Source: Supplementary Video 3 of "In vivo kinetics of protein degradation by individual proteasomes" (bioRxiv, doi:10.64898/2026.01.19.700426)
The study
The authors image single, very long repeat proteins (SERPs, made by translation of circular RNAs) in living human U2OS cells to study how individual proteasomes process substrates, and test how the site of engagement and cofactors such as the ATPase p97/VCP matter.

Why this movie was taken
It belongs to the tests of substrate-internal engagement. Each SERP repeat unit carries 15 SunTag epitopes, 2 ALFA-tags and one dTAG degron, which recruits a ubiquitin ligase when the ligand dTAGv-1 is added. Cells stably express SunTag antibody-mStayGold (greyscale signal; bright spots are labelled SERPs, and unbound antibody gives diffuse signal), a membrane-anchored ALFA nanobody that tethers SERPs to the plasma membrane, and TetR. Per the methods, translation was stopped with puromycin before imaging. Left: no inhibitor. Right: p97 inhibitor CB5083 (5 µM, 10 min pre-treatment). dTAGv-1 is added to both at 5 min; labels show the drugs present. Spinning disc, one frame per 60 s, clock 0 to 65 min. Scale bar 10 µm.

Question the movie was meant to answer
What happens to the SERP spots after dTAGv-1 addition, over what time, and does p97 inhibition make a difference?

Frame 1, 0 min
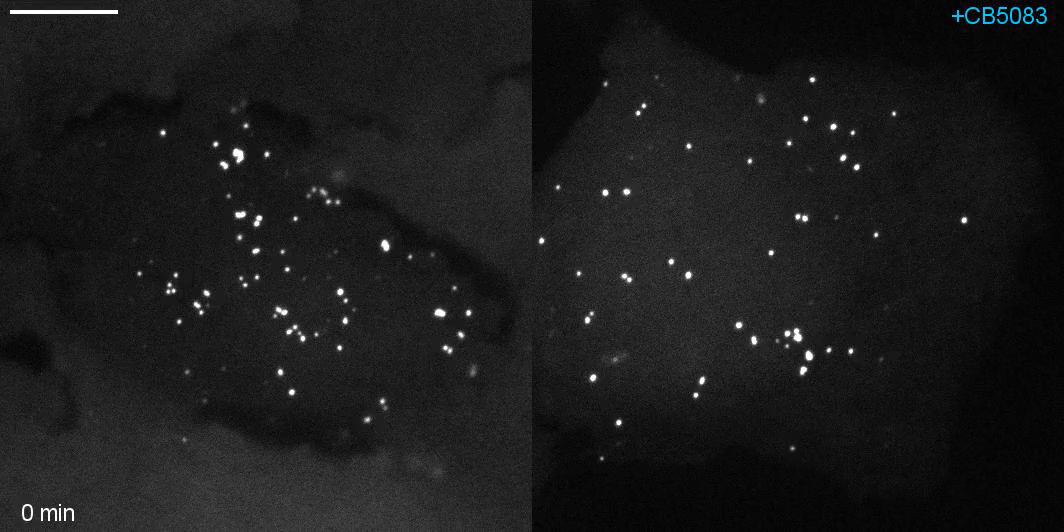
Each bright spot is one or a few giant SERP chains held at the inner face of the plasma membrane, where ALFA nanobodies grip their many ALFA-tags. SunTag antibody-mStayGold coats the repeats, so a spot's brightness reports roughly how much chain remains, and the proteasome should dim it as it unfolds and digests repeat after repeat. Puromycin has stopped translation, so chains should not be growing.

At this point dTAGv-1 is absent, so the degrons have no induced ligase, and both cells show the starting population: dozens of compact spots across the footprint of each. Their range of brightness probably reflects different chain lengths and, in the brightest clumps, several SERPs close together; the few hazy patches may be untethered or out-of-focus material. The untreated cell has clearly less diffuse antibody than the neighbour below it, but about as much as the one above. Its SERPs may have bound part of the pool, though ordinary differences in expression between cells would look the same.

At 5 min dTAGv-1 should bring in the VHL ligase to ubiquitinate degrons all along each chain. Proteasomes also need a loose segment to grip, and p97 is known to unfold ubiquitinated proteins to supply one. The CB5083-treated cell tests whether engagement within the chain needs that help. Its abundant spots show that ten minutes of p97 inhibition has not removed the substrate.

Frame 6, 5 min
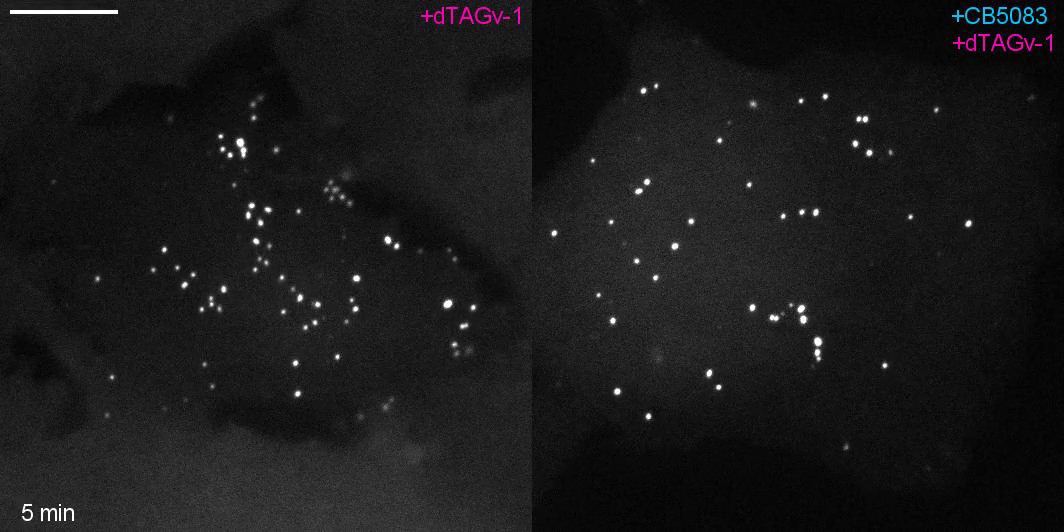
Both cells keep most of their SERPs through these five minutes before induced degradation, giving a baseline: without a recruited ligase, proteasomes remove little of this substrate whether or not p97 works. Dozens of compact spots persist in each cell with no sustained dimming from 0 to 4 min, so bleaching and spontaneous turnover look small on this timescale.

The SERPs do wander, by roughly half a micrometre to a micrometre between minutes. That is slow for a membrane protein and probably reflects drag from many nanobody anchors on each chain. In the CB5083-treated cell, two neighbouring SERPs meet at 2 min and are apart again by 4 min, so proximity alone does not join them, and a brighter spot can be a brief overlap.

dTAGv-1 has only now been added, so ubiquitination can barely have begun. At 5 min many of the untreated cell's SERPs look fainter, some of them hazy near its margin. Diffuse antibody dips slightly in both cells and in surrounding cells at the same moment, so a small focus shift as drug is added probably explains much of this; it is too early to call degradation.

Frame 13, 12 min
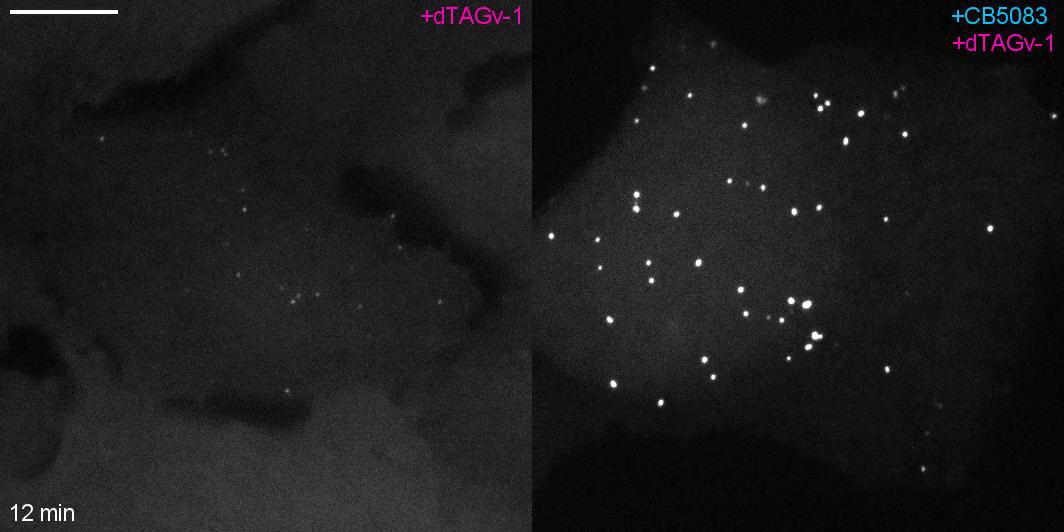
Without inhibitor, dTAGv-1 has triggered rapid destruction of the SERPs. The untreated cell's spots start losing signal within the first minute or two, as drug enters and ubiquitin chains presumably form, while nearly all remain countable. About half the summed spot signal is gone between 7 and 8 min, roughly nine tenths by 10 min, and only about a dozen faint, compact remnants are left at 12 min. Saturation of the brightest spots probably hides some early loss. Such fast, cell-wide fading suggests that several proteasomes may work on each giant chain from many internal degrons: single SERPs digested from one end in the paper's Supplementary Video 1 fade over roughly ten minutes, although chain lengths may differ and spots here cannot show how many proteasomes act. The cell's diffuse antibody rises by some 10-20%, as expected if digested repeats release it, but its neighbours, which hold few SERPs, brighten by 5-10% too, so only part of the rise could be release.

The CB5083-treated cell's SERPs blur briefly at 6 min and are sharp again at 7 min, a focus shift; it keeps nearly all of them bright and mobile, which argues against general bleaching. So p97 activity appears necessary for this rapid loss, probably because it unfolds a segment within the ubiquitinated chain for the proteasome to grip. In human cells a folded ubiquitin-GFP substrate likewise needs p97, unless it carries an unstructured tail (PMC12552062). p97 might also strip antibody or pull chains off their anchors; spot loss alone cannot exclude that.

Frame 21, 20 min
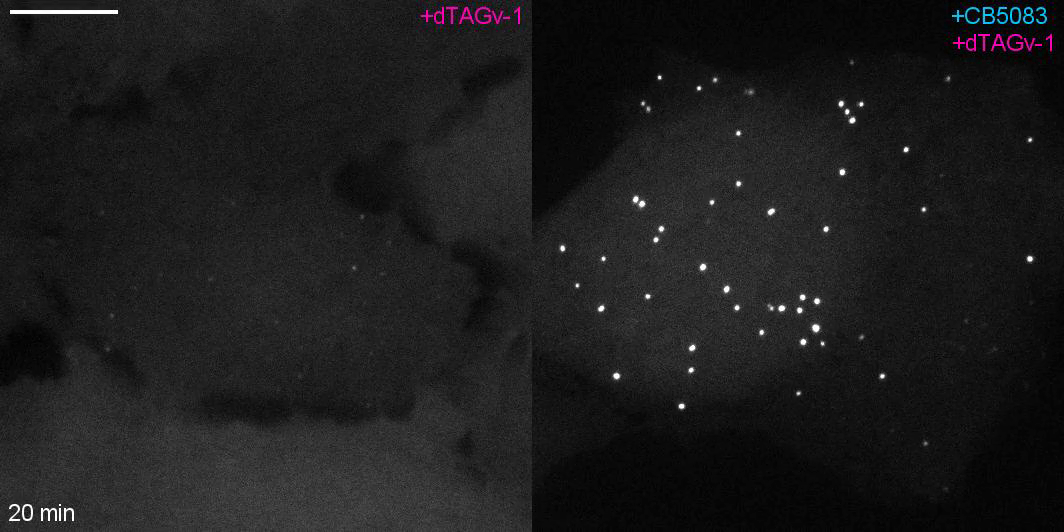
The untreated cell is now finishing off its SERPs, more slowly than in the main collapse. The faint remnants left at 12 min thin out over the next several minutes, and by 20 min only one clear faint spot and a few near-background traces remain. Because they keep fading, most are probably not permanently stalled. They may be short leftover pieces with few degrons and few proteasomes at work, or chains engaged late; some may simply have dropped below detection.

Fifteen minutes after dTAGv-1, the CB5083-treated cell still holds dozens of bright SERPs with no general dimming, so the block is not just a delay of a few minutes. Its SERPs keep wandering, and one very bright clump at 12 min resolves into separate spots a minute later, supporting the idea that such clumps are several neighbouring SERPs. Failed unfolding remains the likeliest explanation, but ubiquitination is not visible here, and p97 inhibition could also deplete free ubiquitin.

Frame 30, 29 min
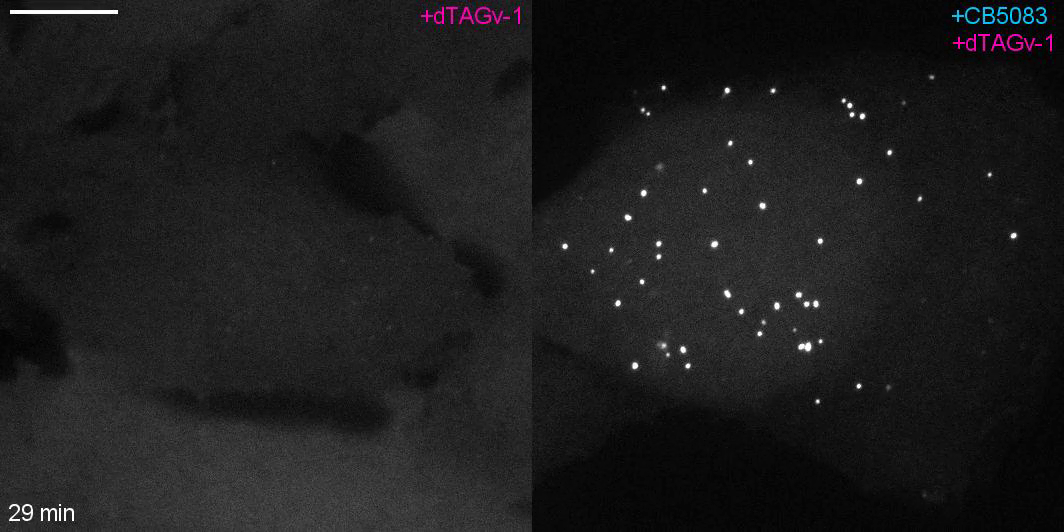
The untreated cell has now cleared essentially all of its detectable SERPs. The last remnants hover near background until about 28 min, and no distinct spot stands out at 29 min. This argues against a sizeable degradation-resistant fraction, although short fragments could persist below detection. No new bright spots appear either, consistent with puromycin still blocking synthesis. The cell stays spread while its borders shift slightly, so cell detachment does not explain the loss.

The CB5083-treated cell still holds about the same number of bright SERPs 24 min after dTAGv-1, so any p97-independent engagement must be rare or very slow here. Most SERPs stay compact and wander only locally; one group of four remains neighbours throughout, as expected for chains with many membrane anchors. A few hazy patches behave differently: one sharpens at 24 min, blurs, then brightens again by 29 min. That probably reflects poorly tethered SERPs moving in and out of focus, and it means haze alone should not be read as digestion.

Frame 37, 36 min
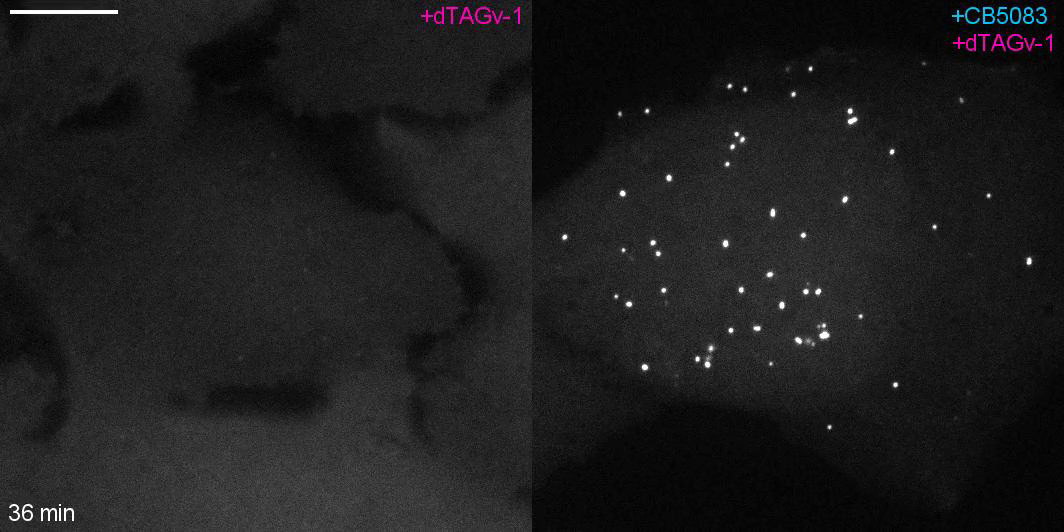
P97 inhibition is still protecting the SERPs 31 min after dTAGv-1, whereas the untreated cell lost most of its own within a few minutes. The CB5083-treated cell keeps roughly the same number of bright, compact SERPs; spot signal has drifted down by no more than about a tenth since the start, which bleaching or focus could explain as well as slow digestion. If proteasomes could often grip these chains internally without p97, clear losses should have accumulated by now. Many spots look saturated, however, so partial shortening of the brightest could go unseen.

The protected SERPs remain mobile rather than collecting into one large aggregate. In the group of four near the upper margin, one drifts away; the other three overlap at 34 min and can be told apart again by 35 min. Near the lower margin, a hazy SERP fades from view and sharp spots reappear there by 36 min, again suggesting focal movement rather than digestion.

The untreated cell shows only near-background specks and no recovery. Gaps around it open and close as it and its neighbours shift their edges, so the cells remain active.

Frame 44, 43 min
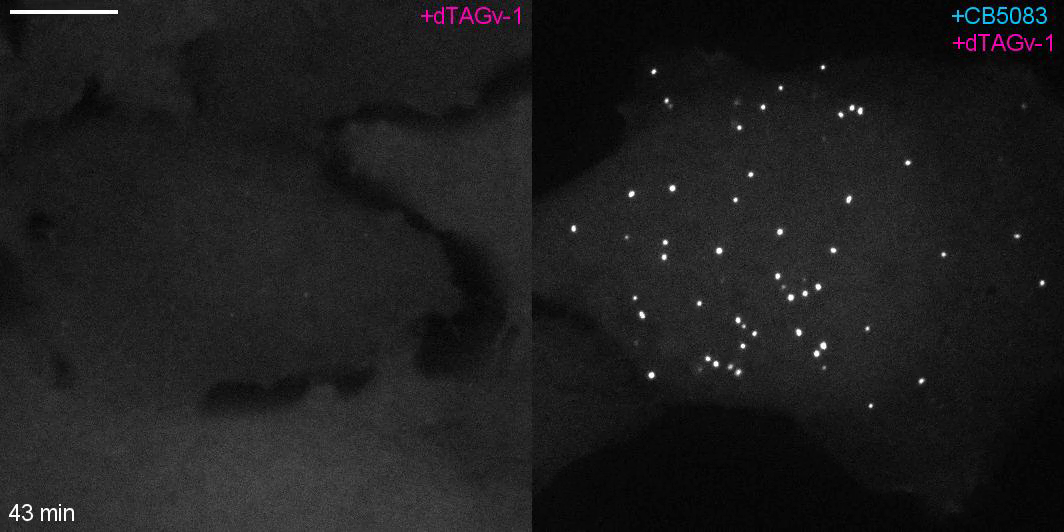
P97 inhibition still holds degradation off 38 minutes after dTAGv-1. The CB5083-treated cell keeps about the same number of compact, bright SERPs, and the few that blur or dim for a minute are matched by others sharpening. A block this long fits proteasomes being unable to start within a folded, ubiquitinated chain, although general ubiquitin stress from prolonged p97 inhibition becomes harder to exclude with time.

The SERPs stay separate and mobile. In the trio near the upper margin, two that overlapped at 36 min are apart by 38 min, and the three later spread almost into a row. At the upper-left margin, the treated cell pushes out a small protrusion from about 40 min, and SERPs now lie within it, as expected if they remain tethered to membrane that reshapes. It also suggests the cell is still active despite the inhibitor.

The untreated cell shows only isolated faint specks, with no sign of recovery, while it and its neighbours close the gap along its upper edge and open others.

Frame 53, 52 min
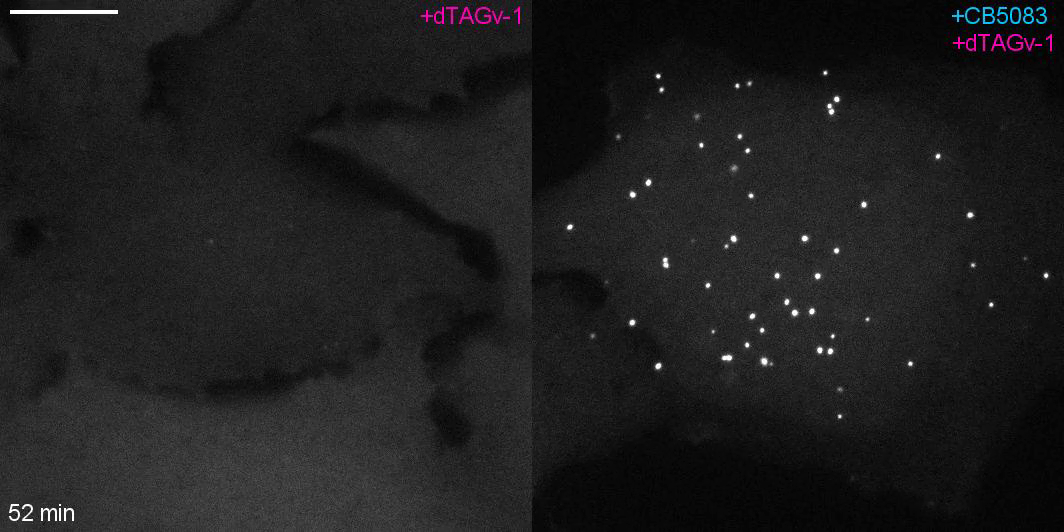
With p97 inhibited, proteasomes still make no clear headway on the SERPs 47 minutes after dTAGv-1. The CB5083-treated cell keeps fifty or so spots, most still compact and nearly as bright as at the start; the average has slipped by about a tenth, which bleaching could explain. That is several times longer than the untreated cell needed for its main collapse, so internal engagement without p97 must be very inefficient here, although modest shortening of saturated spots would still escape notice.

The SERPs also behave as separate, anchored chains. The trio near the upper margin closes into one clump at 48 min, opens at 49, closes again at 50 and is resolved at 52 min; pairs near the lower margin do the same. Repeated separation argues against stable aggregation of the undegraded substrate, even if ubiquitin chains have accumulated on it, which this movie cannot show.

The untreated cell shows only a rare near-background speck, perhaps a residual fragment, and no recovery. Its borders and its neighbours' keep remodelling, opening a new gap near its lower right from about 48 min.

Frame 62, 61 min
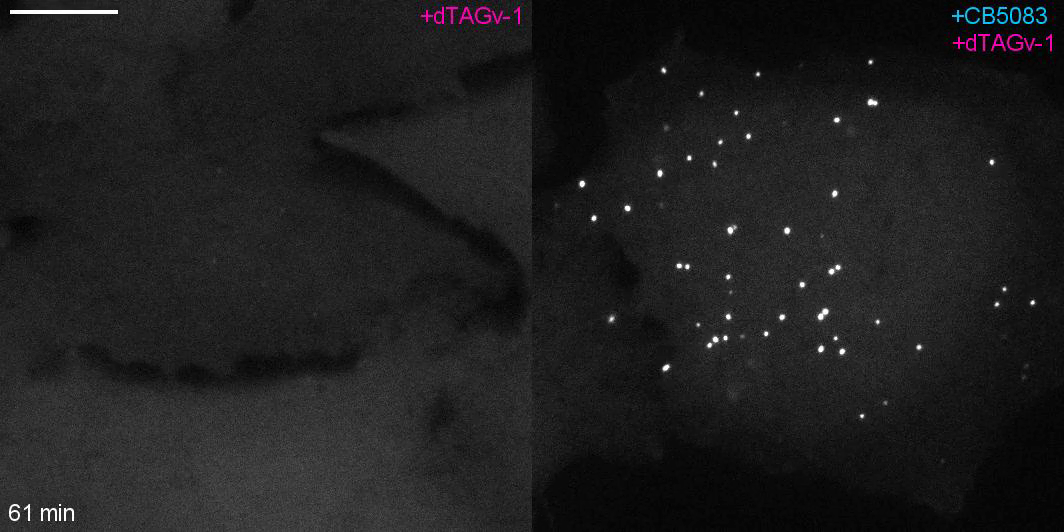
P97 inhibition still protects the SERPs 56 minutes after dTAGv-1. The CB5083-treated cell keeps about fifty spots, most still compact and bright, so even an hour of proteasome encounters with the chain interior yields little visible digestion. A hazy SERP beside the left-hand gap sharpens after 58 min, so haze again looks like a focal effect.

The tethered SERPs follow a cell that is still reshaping. A bright SERP enters the field at the left margin by 54 min and travels about 5 µm, mostly inward. Several near the upper right also shift rightward, one by about 3 µm between 58 and 60 min, probably carried by moving membrane. Two of the upper trio pair up while the third separates. Another pair, left of centre, turns about a quarter circle while its members stay within about a micrometre of each other. They were about 2 µm apart at 46 min, so they are neighbours that came together, and nothing shows that they are physically linked.

The untreated cell shows only near-background specks and no recovery.

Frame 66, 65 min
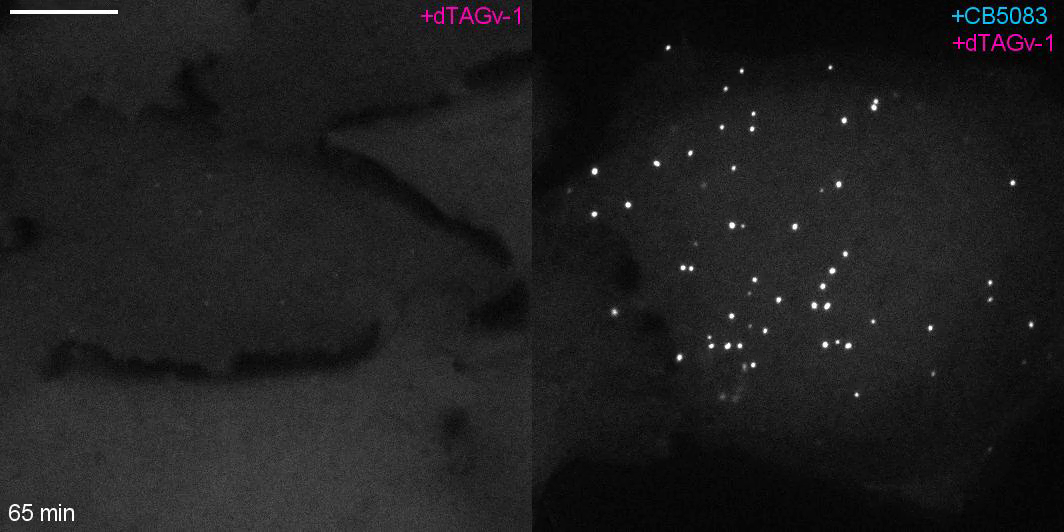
The experiment ends with p97 inhibition still protecting the SERPs an hour after dTAGv-1, while the untreated cell, which lost most of its SERPs within about 7 minutes, shows only near-background specks. The CB5083-treated cell retains fifty or more compact, bright spots, so proteasomes rarely, if ever, complete digestion from an internal site without p97 activity. The simplest explanation is that p97 supplies the unfolded segment they need, though the movie shows neither unfolding nor ubiquitin. Spot signal has drifted down by only 10-15% since the start; bleaching or focus would suffice, but slow, partial shortening remains possible, especially in saturated spots.

The protected SERPs remain individual chains. Two touching SERPs right of centre come apart by 65 min, the upper pair merges at 62 min and reopens, and a dim SERP separates from a bright neighbour. The close pair left of centre tilts and returns while its members stay resolved, about a micrometre apart, so they look like neighbours more than a joined complex. Near the lower margin, a hazy SERP sharpens from 63 min, again suggesting focal movement.

The untreated cell's upper border opens new gaps from its neighbour, so it is still remodelling after clearing its substrate.

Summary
The cells hold giant SERP chains at the plasma membrane through ALFA nanobodies, and SunTag antibody-mStayGold coats the repeats, so spot brightness reports how much chain remains. Puromycin blocks new synthesis. From 0 to 5 min, both cells keep dozens of SERPs, so without a recruited ligase there is little turnover, with or without p97 activity. dTAGv-1 at 5 min should recruit VHL to degrons along each chain, letting ubiquitin mark its interior for proteasomes. Within a minute or two the untreated cell's SERPs begin to dim together; about half their summed signal is gone between 7 and 8 min and roughly nine tenths by 10 min. About a dozen faint remnants are left at 12 min, fade more slowly, and are essentially gone by 29 min, with no recovery. The CB5083-treated cell keeps fifty or so SERPs compact, bright and mobile to 65 min, their signal drifting down by only 10-15%. p97 probably unfolds a segment within the ubiquitinated chain that proteasomes can grip. Both cells keep reshaping their borders, so neither has simply stopped.

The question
DTAGv-1 triggers loss of nearly all SERP signal within about 7 minutes, and the last visible remnants go by about 29 min. p97 inhibition prevents this for the full hour. The movie answers the question clearly for these two cells: compare 0 min with 12 min, when the untreated cell has only faint specks, then 36, 52 and 65 min, when only the treated cell retains bright spots. It answers the mechanism only partly. Ubiquitin, unfolding and proteasomes are not visible, antibody stripping or release from anchors could contribute to spot loss, and saturated spots could hide partial shortening. One cell per condition cannot show variability.

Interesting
1. The untreated cell's SERPs collapse together, then faint remnants fade slowly. Several proteasomes may share each long chain, while short pieces with few degrons recruit fewer. I am moderately confident of the two phases, less of the cause. Unsaturated, faster imaging with graded chain lengths or dTAGv-1 doses would test it.

2. The untreated cell's diffuse antibody rises by some 10-20% as SERPs vanish, but neighbours with few SERPs brighten by 5-10% over the same minutes. Antibody may be released intact rather than digested with its substrate, yet only the excess over the neighbours could show it. Confidence is low. Background-corrected total cell fluorescence should stay constant if so, and proteasome inhibition should prevent the rise.

3. Protected SERPs meet and separate repeatedly, without general aggregation over an hour. Even the closest lasting neighbours, a pair left of centre, were about 2 µm apart at 46 min before drawing within a micrometre. Membrane tethering may keep undegraded chains apart. I am fairly confident of the separation, but unsure of the cause. Tracking differently labelled SERPs, with and without tethering and dTAGv-1, would test it.

